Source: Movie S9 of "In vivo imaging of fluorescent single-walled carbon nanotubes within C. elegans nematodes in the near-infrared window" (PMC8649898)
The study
The authors feed wild-type (N2) C. elegans single-walled carbon nanotubes coated with single-stranded DNA, (GT)15, which emit in the near infrared (above 900 nm), and test them as probes for imaging inside the animals, whose own autofluorescence is a problem at visible wavelengths.

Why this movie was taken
It is part of the time-lapse imaging of nanotubes in live worms after 4 h of incubation with them. Worms were rinsed and mounted with levamisole on an agarose pad. Single panel: brightfield (grey) overlaid with nanotube fluorescence (red), excited with a 730 nm laser and captured by a near-infrared camera at 1 s exposure. 20x objective; scale bar 100 µm. The printed clock runs from 0 to 77 s over 54 frames (about 1.5 s apart on average); playback is stated as 40 times real time.

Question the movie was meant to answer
Where is the nanotube signal in the worm, and does its position, shape or brightness change over time?

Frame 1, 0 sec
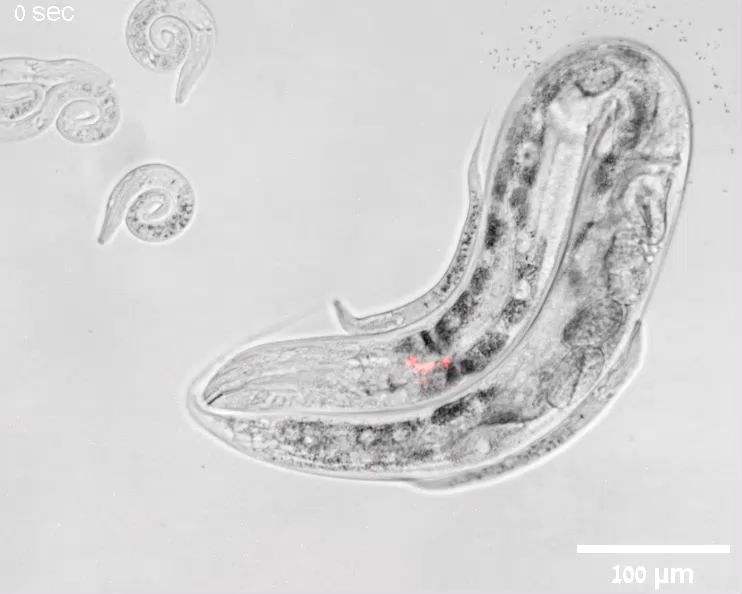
This is a gravid adult hermaphrodite whose gut is the system under test. Its muscular pharynx normally pumps in suspended food, crushes it in the grinder of the terminal bulb, and passes it through a valve into the intestine, a tube of 20 epithelial cells around a microvillus-lined lumen. Swallowed nanotubes should follow this route. (GT)15-coated nanotubes emit beyond most worm autofluorescence, so the movie can ask whether those retained after 4 h stay put, move or change brightness.

The worm lies folded, with its pale, fibrous pharynx in the upper limb beside the tail. The intestine, darkened by its granules, runs back from there, and embryos fill the uterus near mid-body. Levamisole activates acetylcholine receptors on body-wall muscle, contracting and paralysing it, which fits the bent adult and probably the coiled young larvae around it.

The nanotubes form one irregular, branched patch about 30 µm across, just behind a dark structure that is probably the grinder, where the pharynx meets the anterior intestine. This probably marks swallowed material in the first part of the lumen, though material stuck to the epithelium or taken up by it cannot be excluded. No comparable signal appears further along the gut, in the embryos or in the larvae.

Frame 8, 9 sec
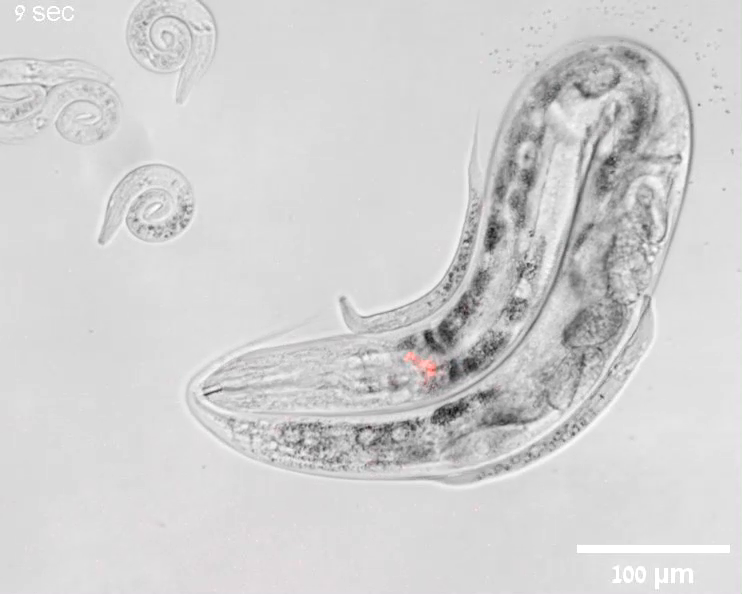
The nanotube mass has rearranged inside the anterior gut rather than travelling along it. Within the first 2 to 3 s its rear arm drew back about 10 µm toward the rest of the patch and folded to one side, turning the branched shape into a compact oblique one that then held nearly steady to 9 s. Its front end stayed just behind the terminal bulb throughout, while the granule-dark intestinal cells beside it shifted far less than the rear arm did.

This favours loose, probably clumped material in the lumen over nanotubes fixed in or on the epithelium, although some may still be attached at the front. The anterior intestine has no muscle sheath of its own, so the push probably came from outside it: residual pharyngeal movement or slight body-wall contraction, as the head also shifted a little. The frames do not show which. No signal spread down the gut, and there is no clear loss of brightness; the denser look may simply reflect compaction.

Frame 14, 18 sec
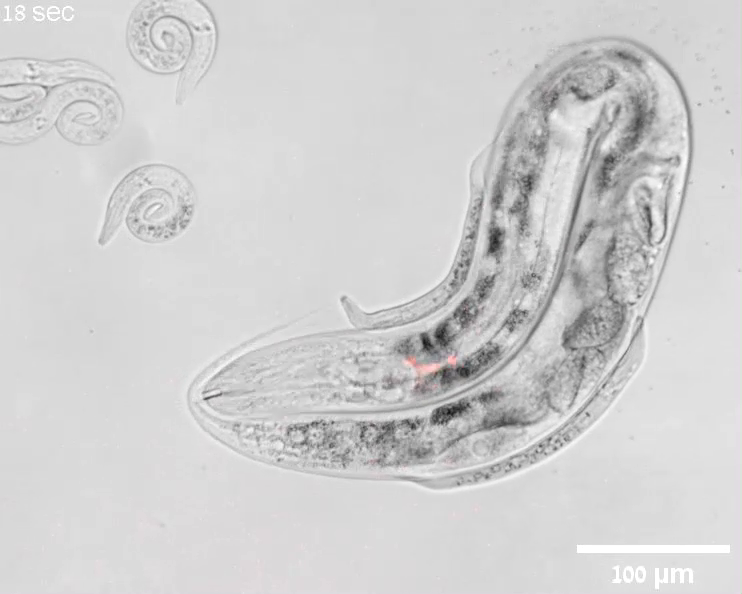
The anterior gut is moving its contents back and forth rather than passing them along. The rear arm of the nanotube mass, folded in at 9 s, extended again by 13 s, reaching about 10 µm further back between the two rows of dark intestinal cells and ending in a bright knot. It held there to about 15 s, shortened at 17 s and was out again at 18 s, while the front stayed just behind the terminal bulb.

This reversibility strengthens the luminal reading: a pliable clump, probably held or wedged at the front, with its free end pushed and drawn back as the lumen changes shape or fluid shifts. The adult moved at each change: its terminal bulb, anterior gut cells and bend shifted about 4 to 6 µm headward as the arm extended at 13 s, 3 to 5 µm back as it shortened at 17 s, and headward again at 18 s. That timing favours body-wall contraction squeezing the lumen, although it is coincidence rather than proof, and pharyngeal pumping, which 1 s exposures would blur, is not excluded. Two larvae also moved, one folding its tail against the adult and another sliding along its outer flank, so they may press on the gut too. The nanotubes did not advance further, and their redistribution masks any small brightness change.

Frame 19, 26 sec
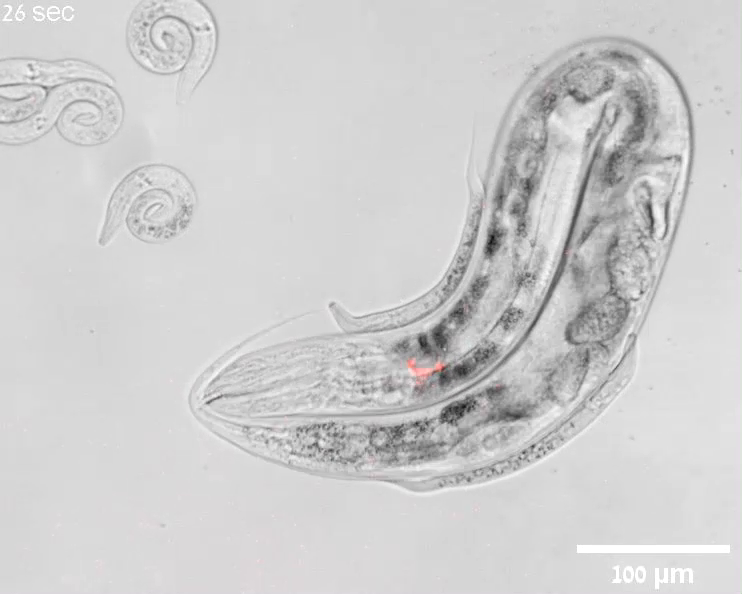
The whole nanotube mass sloshed backward in the anterior gut and then returned, with no net advance. From 18 to 22 s the mass slid about 7 µm down the lumen and thinned, its upper front prong disappearing and its rear knot nearly separating from the rest. By 24 s the prong was back and the rear was retracting, and at 26 s the mass was compact, about 23 µm long. The granule-dark intestinal cells alongside barely moved during the backward shift, so the contents probably moved with luminal fluid rather than with the epithelium.

Because the front moved too, my earlier idea that it was firmly wedged is weakened; a loose clump fits better. In freely feeding worms defecation contractions recur roughly every 45 s, too slow to explain these reversals alone, so residual pharyngeal or body-wall activity remains likelier. One larva freed its folded tail only at 26 s, after the return began. The signal looked fainter when stretched but recovered, arguing against bleaching.

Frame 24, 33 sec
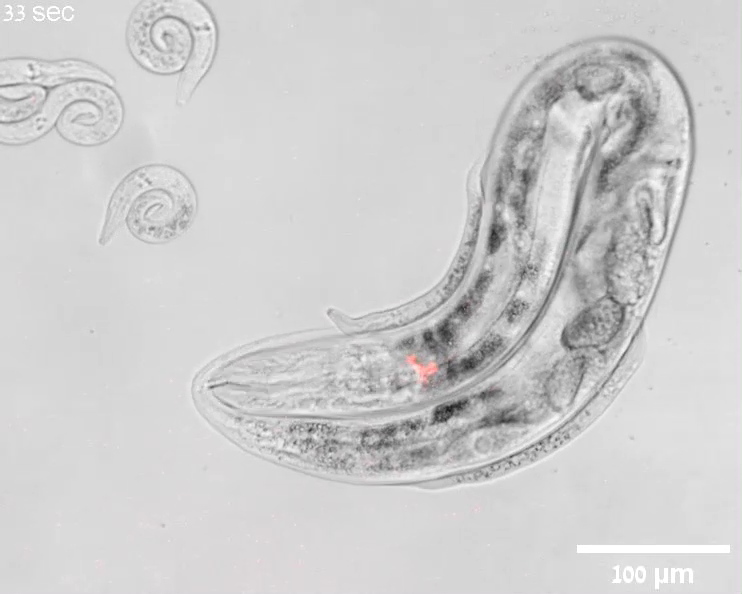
The anterior gut has returned its nanotube mass to the compact, oblique form seen at 9 s, again without passing it backward. The rear arm began folding in at 27 to 28 s; by 30 s the mass had shortened by several micrometres and it then largely held its shape to 33 s. Its front prong stayed just behind the terminal bulb. Recurrence of this form suggests that the shape of the anterior lumen itself sets it, with material filling the same recesses each time it is pushed forward; a cohesive clump, perhaps bound by mucus or bacterial debris, would also fit.

The adult is not fully still. A dark stretch of gut in the opposite limb had jumped about 4 µm at 26 s and was already moving back at 27 s. Between 30 and 33 s the terminal bulb, the anterior gut cells and the bend moved together by about 5 to 8 µm, probably a body-wall contraction or relaxation. The nanotubes were carried only about 3 µm with the tissue and kept their shape, so a body movement of this size need not drive luminal flow. One larva refolded its tail against the adult at about 27 s, so outside pressure on the folding mass is also possible. The signal did not spread along the gut or clearly dim.

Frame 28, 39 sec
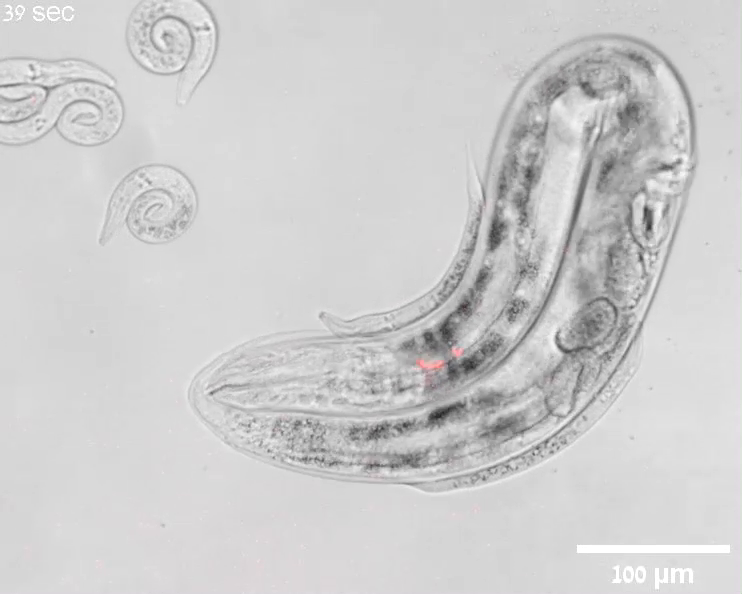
The adult's posterior half made its most abrupt change so far, and in the same step the anterior gut stretched the nanotube mass until it appeared to split. The mass kept its compact form to 37 s. By 39 s the front edge had moved back 6 to 8 µm, and a bright knot lay about 6 µm behind the main arc, between the dark intestinal cells, with only a faint trace of the lower lobe left. Those cells shifted about 3 µm the other way, toward the head, so luminal contents flowed past them.

In the opposite limb the gut, seen before mainly as a single dark band, now shows two dark rows with a pale lumen between them, the embryos have moved about 7 µm, and the probable vulva is wider, wrinkled and bulging at the body edge. The pharynx, the anterior gut and the neighbouring larvae kept their appearance, so a focus jump is unlikely; the posterior half probably rolled about its long axis or contracted. Levamisole can excite body-wall and vulval muscle, but the frames cannot separate vulval contraction from a changed view of it. No egg emerges. Such a movement could have pushed luminal fluid, although only the coincidence is seen. A defecation contraction cannot be excluded, but no expulsion is visible.

The separation weakens my earlier view of a cohesive clump, although a thin or out-of-focus strand may still join the pieces. That could also explain the faint lobe without bleaching. The larva's tail was already free by 35 s, making it an unlikely trigger.

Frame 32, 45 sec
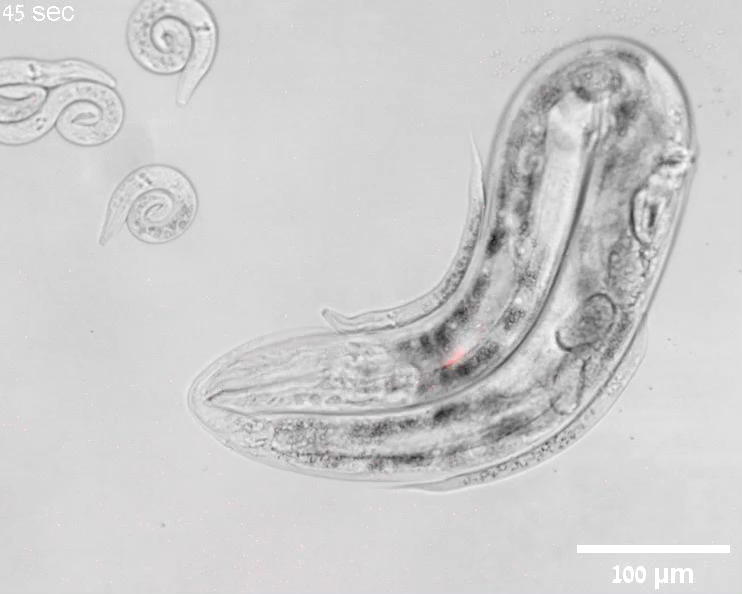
The anterior gut has now carried nearly all the visible nanotubes backward, the first substantial displacement in this movie. By 41 s a faint bridge joined the front arc and the rear knot again, so the split at 39 s was probably a thinned or out-of-focus strand rather than a lasting break. By 44 s the mass had left its place behind the terminal bulb and become an oblique streak between the dark intestinal cells, its front edge roughly 20 µm further back, with only a faint trace left near the valve. Small specks appeared about 30 µm beyond it, fainter and nearer the streak at 45 s.

The intestinal cells did not travel with the signal, strongly favouring luminal flow that also sheds fragments. The driver is not visible: the terminal bulb, the bend and the embryos moved less than about 2 µm between 41 and 44 s, although a brief contraction could fall in that gap. Only at 45 s, after the displacement, did the bulb, gut cells and bend shift about 2 to 3 µm toward the head. A larva's tail pressed against the adult at 41 to 44 s, and could have contributed. The streak's paler look at 45 s may reflect dispersal or defocus rather than bleaching.

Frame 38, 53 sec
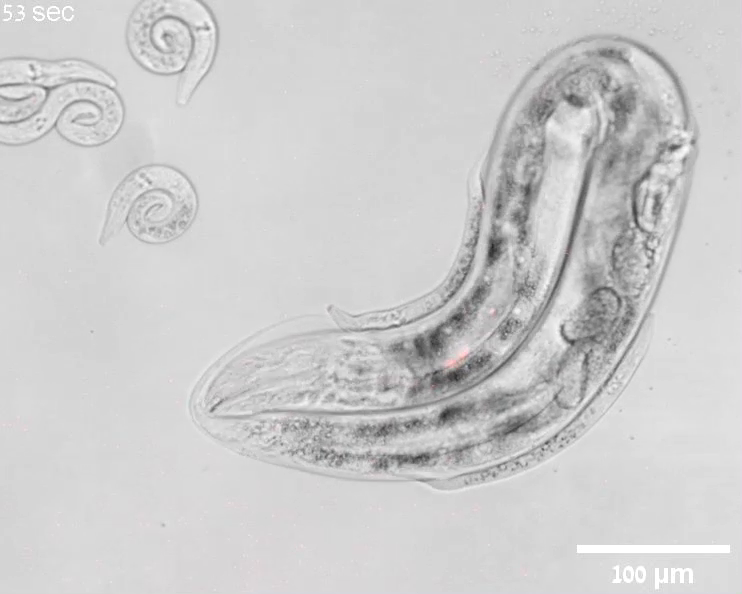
The anterior gut is now sloshing its contents over longer distances, and pieces have separated from the nanotube mass. At 46 s the mass jumped roughly 25 µm further back and thinned into a string of fragments, with a speck farther down the lumen. It came partly forward at 48 s, went back at 49 to 50 s, and by 52 s was again near its 45 s place. At 53 s a small fragment remains about 35 µm behind it. The intestinal cells moved only about 3 µm at the 46 s jump, and toward the head, opposite to the signal. Fragments streaming together past them indicate shared luminal fluid, so flow is mixing and dispersing material without clearing it.

Body movement matches this flow only in part. The adult's bend shifted about 4 µm as the mass surged back at 46 s, which fits a contraction displacing fluid, yet the return of more than 20 µm by 52 s came with tissue shifts of only about 1 to 2 µm in the anterior gut. By 53 s the bend had shifted again by 4 to 5 µm while the main streak hardly moved. The larva's tail was still extended at 46 s, so its folding did not start the backward surge. The mass dimmed while dispersed and partly brightened on regathering, which again argues against bleaching.

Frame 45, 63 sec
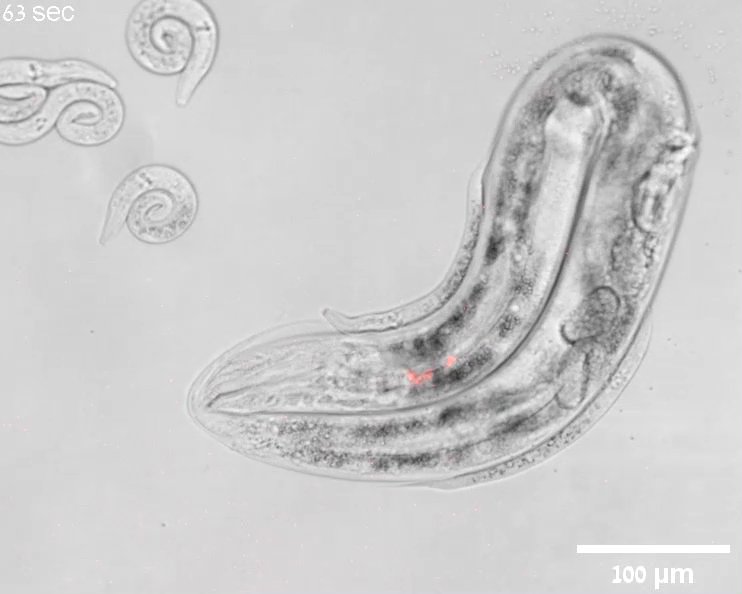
The anterior gut has reversed its longest backward displacement, returning most visible nanotubes to the region just behind the terminal bulb. The mass first stretched about 10 µm further back by 55 s and stayed there to 57 s. It then moved forward in successive steps, about 12 µm by 58 s and a similar step between 61 and 62 s, covering roughly 40 µm in all before settling in two pieces about 20 µm apart. The rear knot may be the earlier fragment catching up, as a faint speck trails the mass at 58 and 61 s, or a piece newly separated from the streak.

The intestinal cells moved by no more than about 3 µm per step until 61 s, again supporting reversible luminal flow. Between 61 and 62 s the terminal bulb, these cells and the bend shifted 4 to 5 µm away from the head while the mass went forward, so body-wall movement may have helped, but the return was already under way. In unparalysed worms, posterior body contraction during defecation pushes gut contents toward the pharynx (PMC9492717), but no clear tail shortening or expulsion appears here. The larva's tail swung free at 61 s, after the return began. No signal from the mass passed into the pharynx, consistent with its valve holding; the very faint trace over the grinder did not strengthen. The regathered mass is bright, so its earlier paleness was probably dispersal or defocus rather than bleaching.

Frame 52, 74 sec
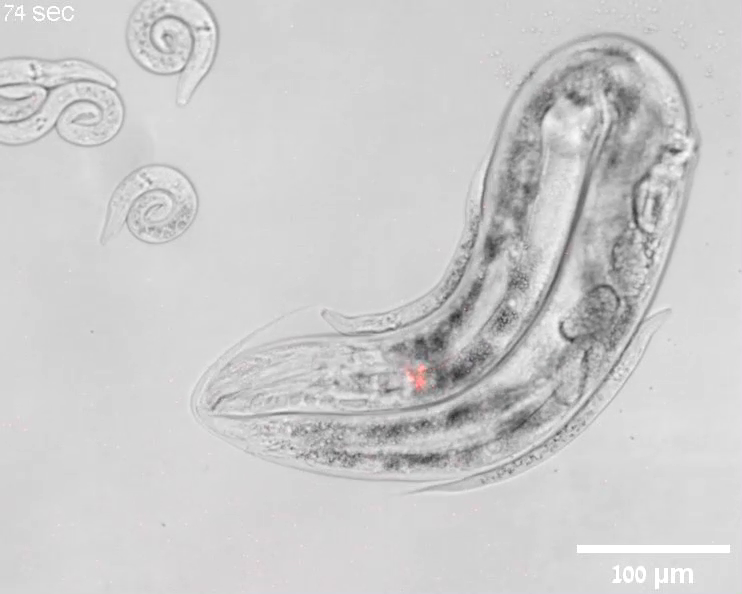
The anterior gut has completed the forward return, regathering its nanotubes against the pharyngeal end of the intestine. The front piece and rear knot held about 20 µm apart until 68 s, then by 70 s had merged into one bright, branched mass. A short rear arm reached back at 72 s and withdrew by 74 s, leaving a clump lying more across the gut than along it. Material pushed forward by luminal fluid probably piles up and spreads sideways where the closed pharyngeal-intestinal valve blocks it.

The rejoining means the earlier separation was temporary, though whether a thin strand linked the pieces is unresolved. The adult's head region and embryos shifted only about 1 to 2 µm during the merger, so a large body contraction is an unlikely trigger. At 72 s the terminal bulb, gut cells and bend shifted about 3 to 5 µm away from the head, and they returned by 74 s, the same interval in which the rear arm appeared and withdrew; body movement may therefore have shaped the arm. Residual pharyngeal activity or slow refilling of the lumen could explain the merger; larvae also moved on both flanks. Nearly all the signal has come forward, with only a faint streak behind it and no obvious dimming, so the gut has mixed its contents without net transport.

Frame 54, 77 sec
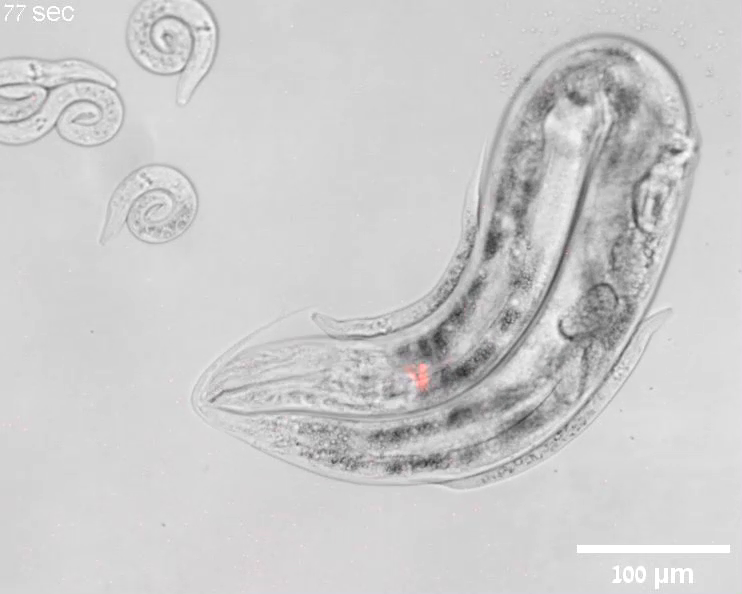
The anterior gut ends the movie still holding its nanotubes just behind the terminal bulb. The mass reshaped in place, from branched at 74 s to a Y at 75 s and a denser wedge by 77 s, while its centre moved only 1 to 2 µm. Pliable luminal material pressed against a closed valve would behave this way.

Between 74 and 77 s the terminal bulb shifted about 4 µm and the anterior gut cells about 2 µm, while the bend and vulval region ended almost where they were, and the pale lumen between the dark intestinal cells looked less distinct. This points to local movement of the head or pharynx rather than a whole-body contraction, although part of the change could be focus. The clump barely responded, so body movement does not always drive luminal flow. The larvae on both flanks also slid.

A faint streak still lies 10 to 15 µm behind the wedge, so a little material remains further back. Overall, the nanotubes moved reversibly, without net passage down the gut, visible entry into embryos or clear bleaching. Over 77 s this shows mixing and retention; it cannot exclude a smaller, immobile fraction in the epithelium.

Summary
The gut of a gravid adult, immobilised with levamisole, held swallowed nanotubes in its anterior lumen and moved them back and forth without clearing them. At 0 s they formed a branched mass about 30 µm across, just behind the pharynx's terminal bulb. Until about 37 s the mass folded, stretched and recoiled, sliding back briefly at 19 to 22 s. At 39 s the adult's posterior half abruptly changed its appearance, probably by rolling or contracting, and the mass appeared to split. By 44 s luminal flow had carried it about 20 µm backward, and at 46 s it jumped roughly 25 µm further and fragmented. It was near its 45 s place again by 52 s, stretched back once more at 55 to 57 s, then returned forward by about 40 µm, lay in two pieces at 63 s, rejoined by 70 s and ended as a wedge behind the bulb at 77 s, with a faint streak behind it.

The intestinal cells moved only a few micrometres per step, sometimes opposite to the signal, so luminal fluid probably carried it. The tube has little muscle of its own, so residual pharyngeal or body-wall contraction probably drove the flow. Body shifts coincided with some reversals, as at 13, 17, 18 and 46 s, but not with others, so neither driver is shown. A closed pharyngeal-intestinal valve would explain why none of the mass entered the pharynx.

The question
The movie answers this partly. Position and shape are clear: the signal lies in the anterior gut, most likely in the lumen, and both change reversibly. The frames at 0, 26, 39, 63 and 77 s show this best, with the largest displacement between 44 and 57 s. A higher-magnification movie of a worm from the same study shows signal filling a Y-shaped lumen just behind the grinder, around bacteria-like rods, which supports a luminal position and suggests the lumen shapes the branched patch. No convincing signal appears in embryos or larvae; most isolated specks stay at fixed places while the adult moves, so they probably come from the camera. A barely detectable trace over the grinder was present from the start and did not grow.

Brightness is less certain. The mass paled when stretched and recovered when regathered, ending about as bright as it began, which argues against marked bleaching, but dispersal and focus prevent measurement. A single view cannot exclude a smaller epithelial fraction, and 77 s says little about long-term retention or photostability.

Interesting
1. The gut mixes its contents during drug-induced paralysis. In other work, defecation contractions drive reciprocating gut flow and body bending also moves the contents (PMC9492717). Here residual pumping, body-wall contraction or defecation muscle activity could act; across the movie, shifts of the gut tissue did not consistently predict the flow. I am fairly confident of the flow, but not of its driver. Fast imaging of the pharynx with calcium reporters in intestine and muscle, plus pumping- and defecation-defective mutants, could separate these.

2. At 39 s the posterior gut, embryos and vulval region changed together within about 2 s and stayed changed to 77 s, without an egg emerging, while the pharynx and the neighbouring larvae kept their appearance. This is probably a roll or contraction of the posterior half, with or without vulval muscle contraction under levamisole. I am confident that the adult moved, but not how. Imaging in depth with calcium reporters in vulval and body-wall muscle, with levamisole-resistant mutants as controls, would test it.

3. The detached coiled larvae stayed nearly still, while the two beside the adult kept sliding or bending. Drug exposure, age or mechanical contact may differ between them. The contrast is clear, but its cause is a guess. Age-matched larvae at controlled levamisole doses, with and without an adjacent adult, would distinguish these.

